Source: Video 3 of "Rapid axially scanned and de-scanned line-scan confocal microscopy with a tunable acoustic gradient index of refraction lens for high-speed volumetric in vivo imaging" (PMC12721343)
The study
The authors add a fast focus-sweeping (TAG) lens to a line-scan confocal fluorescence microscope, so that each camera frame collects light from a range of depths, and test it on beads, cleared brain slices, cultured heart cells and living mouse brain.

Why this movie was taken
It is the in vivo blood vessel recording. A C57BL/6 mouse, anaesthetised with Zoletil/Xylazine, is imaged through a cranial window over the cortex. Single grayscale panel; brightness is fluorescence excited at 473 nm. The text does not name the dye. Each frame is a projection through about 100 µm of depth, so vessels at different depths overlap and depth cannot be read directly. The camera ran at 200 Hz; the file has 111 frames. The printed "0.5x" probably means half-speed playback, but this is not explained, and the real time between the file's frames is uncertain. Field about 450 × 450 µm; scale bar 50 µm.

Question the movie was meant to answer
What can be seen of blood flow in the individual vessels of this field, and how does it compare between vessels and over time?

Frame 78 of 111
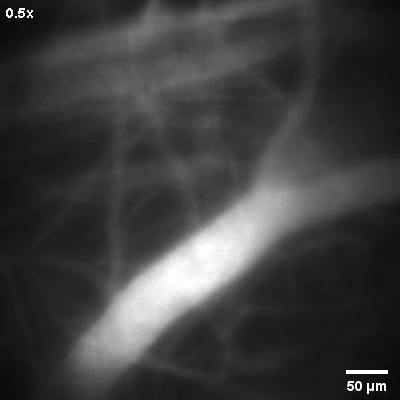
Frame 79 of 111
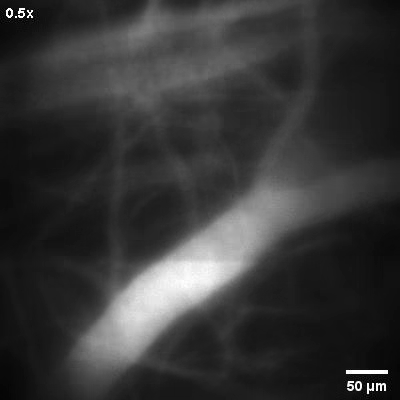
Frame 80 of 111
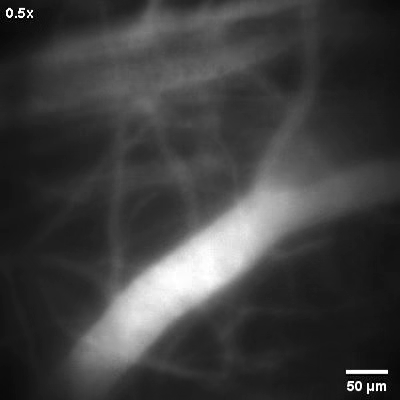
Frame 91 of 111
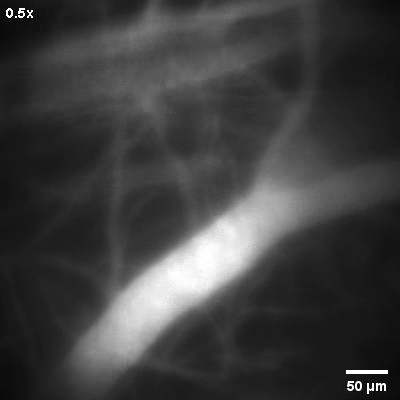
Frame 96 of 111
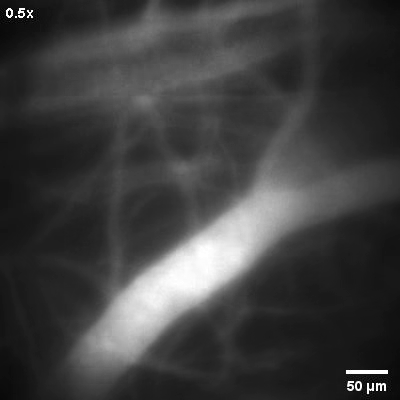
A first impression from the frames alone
A bright stretch of blood splits at a fork and the two halves leave at about twofold different speeds. In the frames a bright stretch enters near frame 73, reaches a fork at frames 83-85 and divides. One part crosses the trunk at about 14 µm per frame, lights the branch point at frame 96 and enters the crossbar by frame 101; the other creeps along the trunk's flank at about 5-6 µm per frame. Ordered arrival shows that these segments are one path and that this thin vessel passes the wide vein without emptying into it. From established knowledge, a flow-dividing fork lies on the supply side, and outflow speeds at such forks tend to be similar [PMC6750893], so the inequality is notable. Inference: one daughter has higher resistance (longer path, pericyte tone or a cell in the way), or it tilts in depth and only looks slower.

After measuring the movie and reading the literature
Bright blood stretch splits unequally at capillary fork
In one recording from a mouse brain, one bright stretch of blood divides at a small-vessel fork, and just past the fork one half appears to move about twice as fast as the other, which is within the ordinary range for such forks.

What cannot be tested comes first: there is one passage of one bright stretch through one fork in one mouse, no depth stack of this field, and no usable vessel calibres. The cause of any imbalance is therefore untested.

What is seen is clear. A bright stretch enters the thin vessel below the right-hand tributary at frames 73-74, forms a Y at the trunk's edge at frames 82-84 and is two pieces by frame 89. It stands six or more times above ordinary variation, and nothing like it crosses the parent or daughters earlier. One piece crosses the trunk in projection, reaches the upper branch point at frames 95-96 and continues into the crossbar, so this route is not simply emptying into the wide vein. The crossbar also carries weaker bright passages from elsewhere, so timing, not brightness alone, links it to this route.

Just past the fork the daughters differ. The crossing branch runs at 11.6 µm per frame and the flank branch at 5.3. Leading edge, centre and trailing edge give ratios of 2.3, 2.2 and 2.0. The two are timed in overlapping frames, so playback cannot explain it. Tilt might: the flank branch would have to descend at about 60 degrees, using nearly the whole depth range and exceeding the paper's largest correction of about 30 % in another field. I put that at 30 %.

Farther along, the flank branch may speed up. Its leading edge and centre do (2.6 and 1.8 times), but its trailing edge does not clearly (1.2 times, range 0.85-1.7), and compression steps fall there. So the first reader's steady creep is doubtful, and so is a firm speed-up. A side vessel does seem to join at that point: a dark packet passes from it into the flank branch ahead of the bright stretch, and this path scores above 23 of 23 displaced, overlapping control paths. Whether it adds speed is open.

Brightness totals of parent and daughters do not balance; the crossing branch lies over a saturated vein, so I give this little weight.

The paper measures only the parent, just upstream of the fork, as a 6.9 µm capillary at 0.95 mm/s (Fig. 6). The split is not plotted.

The claim that the inequality is notable fails against its own citation. There, simulated forks differ by a median of 56 % and living forks by up to 130 %; about 75 % here lies inside that range, though above the in vivo median.

Verdict: the event is real, the interpretation partly right, and the imbalance ordinary: a new case of a known kind.

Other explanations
1. Tilt of B's first segment as main cause of the slowness, 30 %. To hide a true speed of 9.6-11.6 um/frame it must descend at about 57-63 degrees, i.e. 75-100 um over 50 um projected. That just fits the ~100 um depth, so it is not excluded. Against: it uses almost the full range; the paper's own corrections in another field reach about 30 %. Brightness cannot decide (signal times projected speed is the same under tilt or mixing).
2. Higher resistance in B (length, pericyte tone, calibre): compatible, no test available.
3. Cell lodged in B, 5 %: bright and dark blood pass without a pause.
4. Compression/frame timing: 5 % for the early ratio (overlapping frames, three edges agree); about 40 % for the apparent later speed-up of B, since the trailing edge does not show it.
5. Unconnected overlapping vessels at the fork, 7 %: both daughters light continuously from one point at frames 81-84, but no depth stack.
6. A slow white cell behind the bright stretch, with packed red cells after it, about 25 %: a dark train follows in parent and B; no cell body is seen.
Against the tributary-speeds-B reading: the dark packet's speed past the junction is loosely fixed (best 7.5, 5-16 within 10 % of best) and so neither confirms nor refutes a faster B.

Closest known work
Nearest, opened: PMC6750893, red-cell velocity in both daughters of 38 divergent mouse cortical capillary forks, plus simulations. Same: outflow inequality at divergent capillary forks. Different: vessels measured in turn and averaged. Our 2|A-B|/(A+B), about 75 %, is ordinary there: simulated median 56 %, 26 % of simulated forks within 20 %, living forks up to 130 %; the paper says the in vivo median is lower than the simulated one, so 75 % is above the in vivo median but inside its range. What is left as new: only that a single stretch is seen passing parent and both daughters at once.
Opened, no matching passage for the words searched: PMC7693336, PMC10495839. Not opened, leads only: PMC5114676, PMC4735796, PMC7571285 (unequal red-cell partition in model networks).

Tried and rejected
B speed-up as a firm result: dropped, trailing edge 1.2x [0.85-1.7]. Equal speed of A and B farther on: edge-dependent, A/B 0.9, 1.2 or 1.65. Texture correlation for speeds in frames 1-72: dominated by stationary and compression signal, and it failed its positive control in the event frames, so it says nothing. Brightness conservation: does not close (parent about 790, daughters about 1,400 units; signals of a check times speeds), which counts mildly against a simple closed split, though A lies over the saturated trunk and depths differ. Calibre: blur-limited. Per-frame position of the stretch: stepped by compression.

